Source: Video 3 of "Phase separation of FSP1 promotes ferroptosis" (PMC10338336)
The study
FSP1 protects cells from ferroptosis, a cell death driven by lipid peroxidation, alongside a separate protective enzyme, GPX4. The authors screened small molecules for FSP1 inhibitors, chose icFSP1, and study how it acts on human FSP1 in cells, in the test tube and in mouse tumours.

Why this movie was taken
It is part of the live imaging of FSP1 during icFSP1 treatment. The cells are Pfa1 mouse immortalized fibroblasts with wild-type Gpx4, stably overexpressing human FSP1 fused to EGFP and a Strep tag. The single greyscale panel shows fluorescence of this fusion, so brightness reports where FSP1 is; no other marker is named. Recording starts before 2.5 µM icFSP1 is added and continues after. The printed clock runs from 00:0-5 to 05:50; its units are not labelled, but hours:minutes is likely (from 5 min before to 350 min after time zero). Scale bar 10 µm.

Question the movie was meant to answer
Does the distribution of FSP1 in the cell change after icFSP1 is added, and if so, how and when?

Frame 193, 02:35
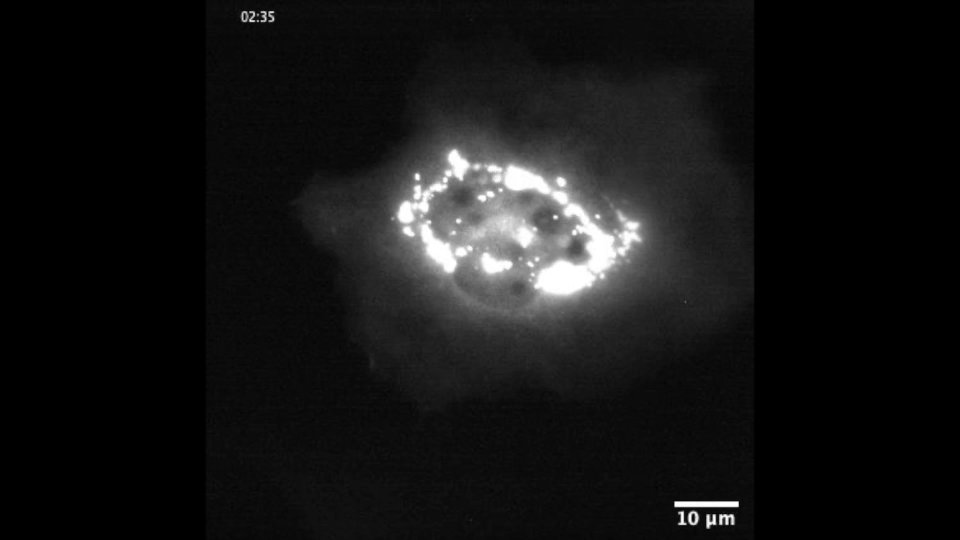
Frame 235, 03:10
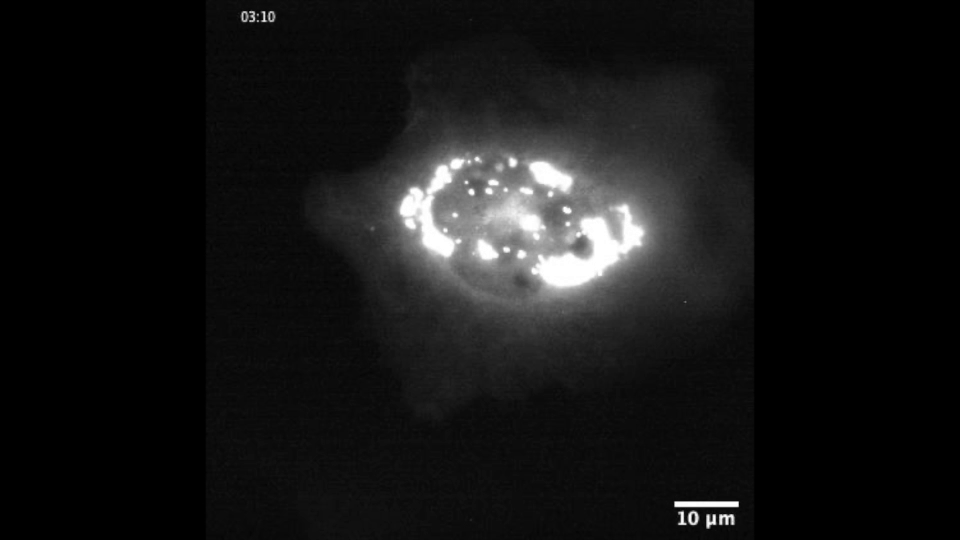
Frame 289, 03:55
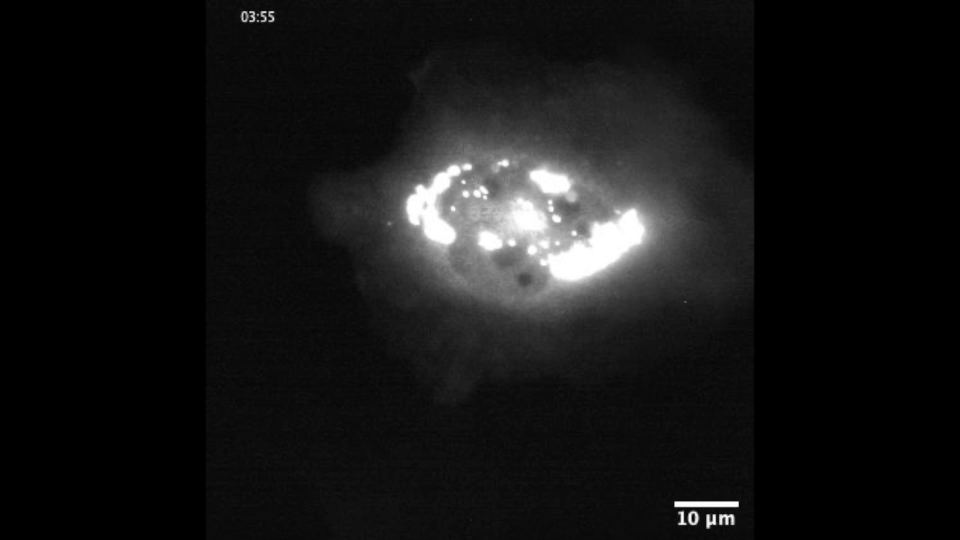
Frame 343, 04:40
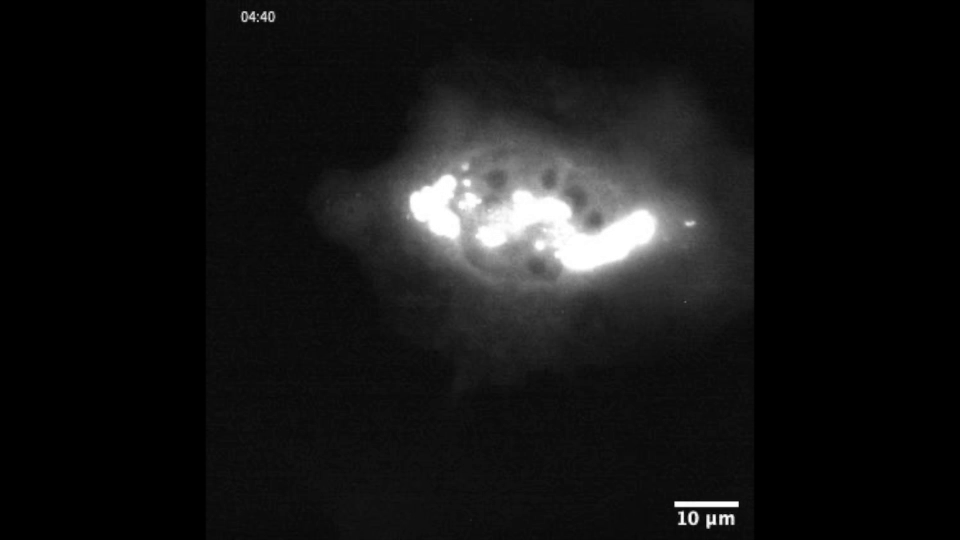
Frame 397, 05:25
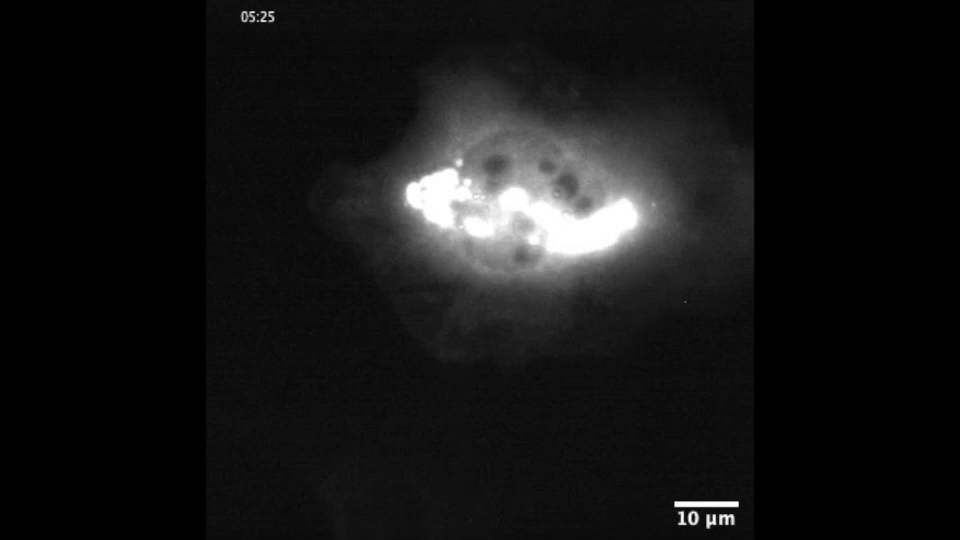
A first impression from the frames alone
The perinuclear ring collapses into a belt that may follow the old nuclear cleft. Seen: the ring of FSP1 bodies closes mainly along one axis. Upper and lower parts draw toward the nuclear midline, while the two ends stay near the nuclear flanks, leaving by 05:00-05:50 a belt with several nucleolus-like patches on one side and one or two on the other. Before treatment a deep cleft entered the nucleus from the flank where the long bar later lies, with nucleolus-like patches in both lobes. Inference: FSP1 bodies may settle into a nuclear fold, so that nuclear shape templates their final position. A contractile actin belt over the nucleus would look similar. The notes describe individual masses crossing the nucleus, but not this one-axis collapse or its possible match to the cleft.

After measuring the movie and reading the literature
Drug-induced protein clumps gather near a nuclear fold
In one filmed cell, a ring of FSP1 clumps around the nucleus closes along one direction into a belt that covers the place where the nucleus was notched before the drug, but whether the notch guides the clumps is untested.

What is missing comes first. To say that a nuclear fold guides FSP1 masses one needs z-sections, DNA, lamin and tubulin markers, and many notched and smooth nuclei. These files offer one channel and two notched cells, and the one directional test went against a tight match.

Before treatment this fibroblast has a kidney-shaped nucleus: a bright wedge enters from the right, with dark, nucleolus-like patches in both lobes. After icFSP1, condensates form a ring, fuse, and close along one direction. The narrow width of the bright material (SD) falls from 7.7 µm at frame 121 to 2.2 µm at frame 427, while the long direction changes little, at four thresholds. Patches on opposite sides of the belt stay 89-96 px apart, so the nucleus is not simply flattened, although it shortens along the belt. The observation is confirmed in 1 of 1 cell; no other movie shows the same belt (0 of 5).

I then carried the cleft forward with five hand-picked patches. The old cleft mouth and tip lie inside the masses at 4 of 5 measured frames (193 onward), while former top and bottom rims end more than 5 µm outside. Against this, the mouth is just outside at frame 121, the opposite flank is equally near the masses, and 28-33% of the whole outline is covered late on, so coverage of one point is weak evidence. The cleft points 20-47° downward, the belt 11-12°, and at frame 325 the long bar slopes the other way. The cell's long axis fits the belt about as well.

In Video 4 the top cell has a streak dividing its nucleus before drug; its masses close onto that waist and washout reveals two lobes. Two smooth nuclei beside it form no belt. By eye, that makes 2 of 2 notched and 0 of 2 smooth: suggestive, no more.

My reading is that masses move to a juxtanuclear centre that lies in or over the notch in these two cells. Movement and position are seen; the cause is untested. Transport to the centrosome region, an actin belt, the cell axis or chance fusion remain open. The masses did not start the notches, which precede the drug, but may deepen them.

The source paper, the nearest paper opened, reports free movement and fusion and shows this cell to 40 min; the parts read do not discuss nuclear shape. Other figures were not opened. Inclusions in nuclear hollows are known (PMC2593798, abstract opening only). What may be new is that the notch came first.

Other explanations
1. Inward transport to the centrosome/Golgi region, with the notch a by-product of that centre. Likely overlap with the best explanation, about 0.35. For: a bright patch at the inner end of the cleft before drug and within the belt region later; masses gather at one side in a smooth nucleus. Against or untested: no marker; a point target alone does not give a belt.
2. Belt follows the cell's long axis, or a contractile actin belt over the nucleus, about 0.3. For: the cell axis turns from 57-74° to within -12 to 0°, 11-23° from the belt, as good a match as the cleft; the top mass crosses the upper lobe in projection. Against: Video 4 masses settle at the waist (by eye). No actin marker.
3. Masses press the nucleus and make the waist, about 0.1 as main cause. For: the Video 4 waist becomes clearer during treatment. Against: both folds seen before drug. Later deepening is possible.
4. Chance fusion of drops, about 0.15. For: objects fall from 30 to 2; about a third of the outline is covered anyway. Against: fusion alone need not clear top and bottom rims.
5. Artefact (focus, saturation, rotation), below 0.05 for the collapse: thresholds agree and cross-belt patch spacing is constant. Saturation does widen the masses and could inflate cleft coverage.

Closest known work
Nearest paper opened: PMC10338336, the source (passages and figures). Same cells and drug; it reports movement and fusion. Left as new: the one-axis collapse and its overlap with a pre-drug cleft.
The following were not opened; only the opening of the abstract was seen.
PMC2593798: huntingtin aggregates beside the nucleus with a focal distortion of the envelope. Same: masses in a nuclear hollow. Differs: distortion associated with the aggregate; here the notch comes first.
PMC3447744: kidney-shaped nucleus around a juxtanuclear compartment in cytomegalovirus infection. Similar geometry, different cause.
PMC9033585: aggresomes assemble at the centrosome, a known juxtanuclear collecting point.
PMC5974301: perinuclear actin cap and nuclear shape, relevant to the actin rival.

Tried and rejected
Nuclear flattening across the belt: rejected, spacing constant. Threshold dependence: rejected. Tight match of belt and cleft angles: came out against. Carrying the whole outline forward to get a nuclear axis: unstable because the starting outline is nearly round, not used. Automatic lobes in Video 4: merged, no usable axis, so that cell is by eye. Landmarks were picked by hand after seeing the movie; the lower-lobe patch is uncertain in identity between about frames 127 and 163, which affects the carried-forward cleft at later frames.

